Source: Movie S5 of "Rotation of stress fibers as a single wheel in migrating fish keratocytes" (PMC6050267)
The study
The authors image the actin cytoskeleton of keratocytes, the wound-healing cells of fish skin, cultured from scales of the Central American cichlid Theraps nicaraguense. They ask what the stress fibers, which lie almost perpendicular to the migration direction, do during crawling.

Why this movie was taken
It shows the actin cytoskeleton at the ventral (substratum-side) surface of a cell chosen as a typical slow-migrating example; a companion movie shows a fast one. No drug treatment is mentioned for this cell. Single grayscale panel, fluorescence; the label is most likely Alexa phalloidin (F-actin) loaded into the live cell by electroporation, as elsewhere in the paper. Keratocytes have a frontal crescent-shaped lamellipodium and a rear cell body containing the stress fibers. Part of what may be another cell appears at the top; the paper does not mention it. Kymographs of this cell used images 2 s apart; playback is 30 times real time. No clock or scale bar is printed.

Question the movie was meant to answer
In the laboratory frame of reference, how do the stress fibers at the ventral surface move compared with the cell body?

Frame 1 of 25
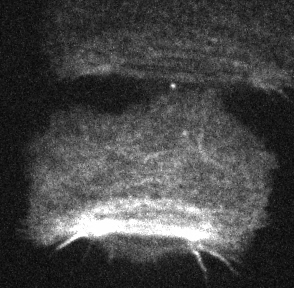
This keratocyte crawls by coupling two actin machines. At the front, a broad lamellipodium polymerises a branched actin meshwork against the membrane and grips the substratum. At the rear, under the cell body, actin and myosin II form contractile stress fibers lying across the direction of travel. In other work on keratocytes, this rear contraction helps pull the trailing edge free, and the fibers appear to form from lamellipodial actin reaching the cell body. The experiment asks whether the ventral fibers stay fixed to the substratum, travel with the cell body, or move at some other speed.

The cell is already polarised. F-actin, probably reported by phalloidin, is dim and diffuse across the wide front, which faces a probable neighbouring cell, and concentrates at the rear in a dense transverse bundle, too saturated to resolve single fibers. A weaker arc lies just ahead of it, and faint oblique strands farther forward may be fibers being assembled. Thin actin-rich processes trail from both ends of the bundle, probably retraction fibers still attached where the rear has withdrawn. Dim cytoplasm bulges behind the bundle, so the bundle is not quite the rear margin. One frame cannot show movement; the separate arc and main bundle offer landmarks to follow against the cell outline.

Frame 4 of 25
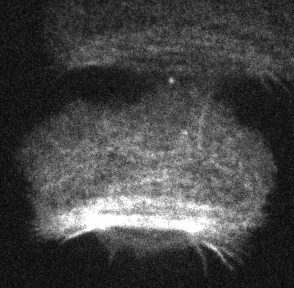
The cell is crawling toward its neighbour, and its actin structures move forward at different rates over the substratum. The lamellipodium advances clearly on one flank, while a bright actin spot and the faint transverse strands behind it barely shift, consistent with an actin meshwork nearly stationary against the substratum. The weaker arc creeps forward slightly. The rear edge of the main bundle advances roughly twice as far, about keeping pace with the bulging rear margin. So the rearmost fibers are not fixed to the substratum: they are probably being carried or pulled forward with the cell body, whereas newer fibers ahead remain better anchored. The blurred bundle edge could also shift if its rearmost filaments disassemble.

At the opposite end from the short, retreating process, both trailing fibers give ground. The tip of one creeps forward about half as far as the bundle, and the other dims and recedes about as far as the bundle moves. They are probably retraction fibers whose adhesions resist but are already slipping. The neighbour's rear edge also withdraws and trails similar fibers, so it is probably a second keratocyte crawling the same way.

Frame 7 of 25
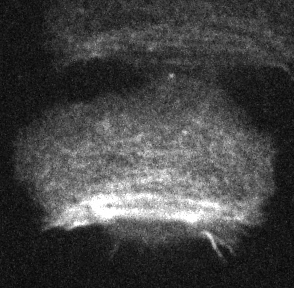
The rear stress fibers keep moving over the substratum and close up on the slower fibers ahead. The main bundle's rear edge advances about twice as far as the arc in front, and about half as far again as the cell-body margin behind it. An actin spot in the lamellipodium stays put and the faint strands just ahead of the arc barely move, so the meshwork there remains nearly fixed. Forward motion thus increases from front to rear, which would suit myosin II contraction drawing fibers together as adhesions under the rear weaken. The bundle also becomes narrower and less saturated, however, and its edge is gaining on the cell body, so filament loss at its trailing side probably accounts for part of its apparent advance.

Rear adhesions are now giving way: one retraction fiber has disappeared, and the longer one beside it has shortened, its tip no longer fixed. In the lamellipodium, a lengthwise actin rib fades, probably remodelled into the surrounding meshwork, while the front advances on one side behind the withdrawing neighbour.

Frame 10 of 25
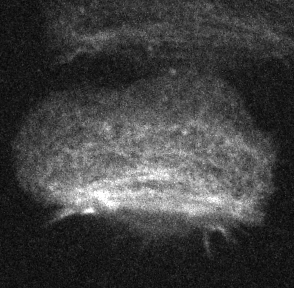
The rear stress fibers dim as the arc ahead of them is overtaken, and different fibers farther forward become stronger. The saturated bundle fades to a softer band that closes on the arc I have followed, so the two now look like two strands of one band. The faint strands in front of it brighten and sharpen into a new arc, so bleaching alone would not explain the fading. Probably new fibers mature in front while old ones disassemble, relax or lift away from the imaged surface; in other keratocytes, stress fibers thicken as they near the rear and thin after detaching there [PMC12582641].

The speed gradient persists: a lamellipodial actin spot is stationary, the new arc creeps, the overtaken one moves about twice as far, and the bundle's rear edge moves farthest, nearly matching the cell-body margin. Because the band is fading, that edge mixes real transport with filament loss. A compact actin patch at one rear corner is better evidence of transport: it moves forward and inward while the tip outside it hardly shifts, drawing out a thin tether. That fits contraction pulling the flank in.

At the opposite corner, the long retraction fiber dims and its tip swings inward, so its hold is failing. The lamellipodium meanwhile extends into the space behind the withdrawing neighbour.

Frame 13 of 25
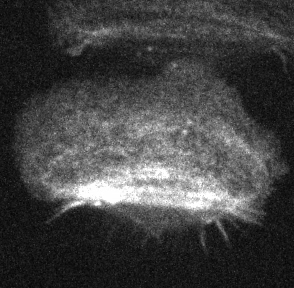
The rear stress fibers regain their F-actin signal and pack together just as the rear slows, so the fading was not a steady dissolution. Bundle and cell-body margin both advance only about half as far as in the previous interval. At the corner with the thin tether, the bundle gains intensity until it saturates, and the rest of it brightens too. Its rear edge still moves forward while the new arc ahead barely shifts, narrowing the gap between them. The lamellipodial spot remains fixed. Myosin II probably packs filaments together here, though added actin or fibers settling closer to the imaged plane could also brighten them.

The compact actin patch supports real transport: it travels forward and inward, drawing the tether out from its nearly fixed tip. At the opposite corner the bundle's end splays into short strands, and retraction fibers still resist withdrawal.

Farther forward, an oblique strand along one flank becomes clearer, possibly lamellipodial actin being organised into a new fiber. The front keeps advancing as the neighbour retreats, leaving a stationary actin spot behind.

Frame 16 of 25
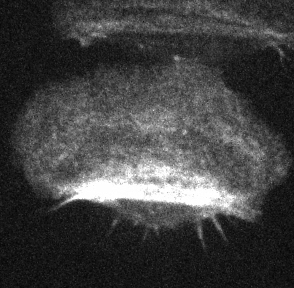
Contraction at the rear now appears to gather the stress fibers into one dense transverse cable, which still slides forward over the substratum. Strong F-actin signal spreads from the tethered corner until it saturates along nearly the whole bundle, while the lamellipodium does not brighten, so a general gain in signal is unlikely. The bundle's rear edge advances while the arc and the lamellipodial spot stay almost still, narrowing the gap between bundle and arc. Myosin II probably packs the fibers, although added actin could contribute.

The compact patch merges into the cable, and its tether, previously almost fixed at the tip, swings forward and straightens: its adhesion is probably slipping under tension. At the opposite corner the splayed strands draw together, while nearby retraction fibers hold and another emerges behind the cell body.

The front fills the hollow beside its leading bulge. The flank strand I suggested was becoming a new fiber blurs instead, weakening that idea.

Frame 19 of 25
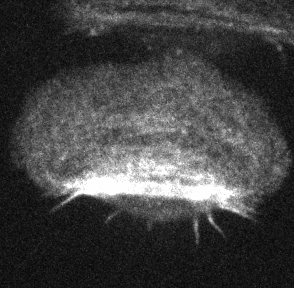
The stress-fiber cable now slides forward while still narrowing a little. Its front edge advances by rather more than half as much as its rear edge, and its strong signal hardly changes, so transport with continued packing explains this interval better than filament loss at the trailing side. The arc and the lamellipodial spot barely move, so the fibers do not share one speed: the rearmost come nearest to that of the cell body, whose margin advances somewhat farther, while those ahead remain nearly fixed. A narrow strand also becomes distinct between cable and arc on one side, possibly a fiber about to be gathered in.

The corner opposite the tether sharpens from a blunt, splayed end into a drawn-out point with its tip nearly in place, as expected if contraction pulls against a lasting adhesion. The tether's tip has all but stopped too, so its slip was temporary. Between the corners, retraction-fiber tips shift forward and some fibers bend, suggesting failing adhesions and lost tension.

The front keeps advancing, filling its flank into a smoother fan.

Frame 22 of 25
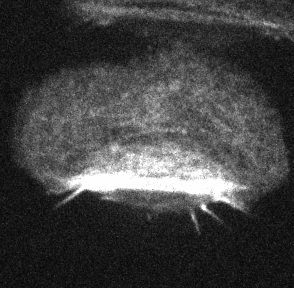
The stress-fiber cable keeps sliding forward over the substratum and is closing on the fibers ahead of it. The narrow strand I suggested might be gathered in also advances, but more slowly than the cable's front edge, so the gap nearly closes. The lamellipodial spot still does not move. This supports graded motion, fastest at the rear, where the cell-body margin advances at least as far as the cable. The cable also saturates more evenly, probably through further myosin II packing, though actin could be added.

Rear adhesions are yielding: tips at both corners creep forward and inward, and a short retraction fiber folds against the cell margin. One bent fiber straightens as a compact actin knot at its base is drawn forward, suggesting that tension has returned.

In one side of the lamellipodium, oblique strands sharpen, possibly actin bundles forming within the meshwork; their fate is unclear. The neighbour continues to withdraw, losing most of a trailing fiber, while this cell's front fills one shoulder.

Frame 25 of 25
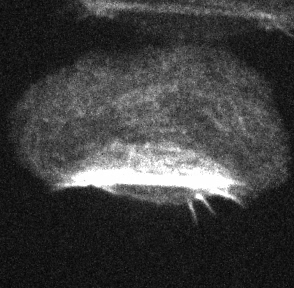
The rear adhesions now release faster than the stress-fiber cable slides. The straight tether at one corner shortens, then folds into the cable's tapered end, so its substratum hold has failed. A small mid-rear fiber is resorbed too. Near the opposite corner, retraction-fiber tips slip forward, and the actin knot moves about twice as far as the cable as it closes on the cable's rear. Myosin II tension probably drives this recoil.

The cell-body margin now clearly outpaces the cable, advancing more than half as far again, so the dim cytoplasm behind the cable shrinks as the cell rear catches up. The cable's front edge advances less than its rear. The arc moves forward about half as far as the cable's rear edge, so it is no longer nearly fixed, while the lamellipodial spot still holds position. The narrow strand has largely merged with the cable, supporting gathering.

Across the movie, then, the fibers have no single speed: the rear ones keep up with the cell body at first and later lag it, those ahead slip little until the cable nears them, and the lamellipodial meshwork stays anchored. The front fills both shoulders rather than extending its leading bulge.

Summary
This keratocyte crawls by coupling actin assembly at the front to contractile stress fibers at the rear. No clock is printed, so times are frame numbers. From frames 1 to 25, the lamellipodium advances behind the retreating neighbour, first at its leading bulge and later at both shoulders (19–25). One actin spot within it stays fixed throughout, so the meshwork there is probably anchored to the substratum while new actin is added at the edge.

The rear bundle slides forward continuously, fastest up to frame 10 and about half as fast afterwards. It dims toward frame 10, brightens again from the tethered corner by 13, and by 16–25 has become a dense, straighter cable. Myosin II probably packs the fibers, although actin could also be added. Slower fibers ahead are overtaken: the arc seen in frame 1 merges with the bundle around 10–16 and becomes the cable's front, while strands that were faint in frame 1 brighten into the next arc. Retraction fibers hold, slip and then release, most clearly at 22–25.

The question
In the laboratory frame, the ventral stress fibers move less the farther they lie ahead of the rear. From 1 to 25, the first arc covers about 0.4 of the distance covered by the cell body's rear margin, the next fiber about 0.2, and strands farther forward less than 0.2. Most ventral fibers therefore slip little over the substratum, and the cell body moves forward over them; they speed up only as the rear reaches them. The rear cable is the exception. Its rear edge covers nearly nine-tenths of the margin's distance overall, keeping up with the cell body or gaining on it until frame 10 and then moving at about 0.7 of its pace. The fixed lamellipodial spot is an internal reference.

In the companion movie of a fast cell, fibers under the cell body travel at about 0.7–0.8 of the margin's pace (frames 1–16), and a fiber forming ahead is nearly still before it speeds up. So slippage there is not confined to a rear cable.

The movie answers well for the resolved fibers ahead and only partly for the cable, which is saturated, gathers in other fibers and may lose filaments at its rear edge. The cell body is seen only as an outline, so lifting or rotation of fibers around it, known in keratocytes [PMC12582641], cannot be told from sliding.

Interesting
1. A bright actin spot at the leading bulge moves forward with the edge (1–19), whereas the interior spot stays fixed. It might be a membrane-linked polymerisation site or a contact with the neighbour. Confidence: moderate for the motion, low for its identity. Test: image VASP or Arp2/3 with F-actin and a membrane marker, with and without a neighbour.

2. The cable dims as it slides fastest, then brightens from one corner as the rear slows. Old fibers may detach and thin, as proposed for keratocytes [PMC12582641], before newly overtaken fibers rebuild the cable; a change in distance from the imaged plane could look similar. Confidence: good for the intensity and speed changes, low for their cause. Test: image myosin II with unsaturated F-actin in z-stacks and apply blebbistatin.

3. The corner tether nearly holds (10–13), slips by frame 16, holds again until about 20, then folds into the cable by 25. Adhesions may resist and reset tension before release. Confidence: moderate. Test: combine traction force microscopy with vinculin imaging, and cut tethers by laser.

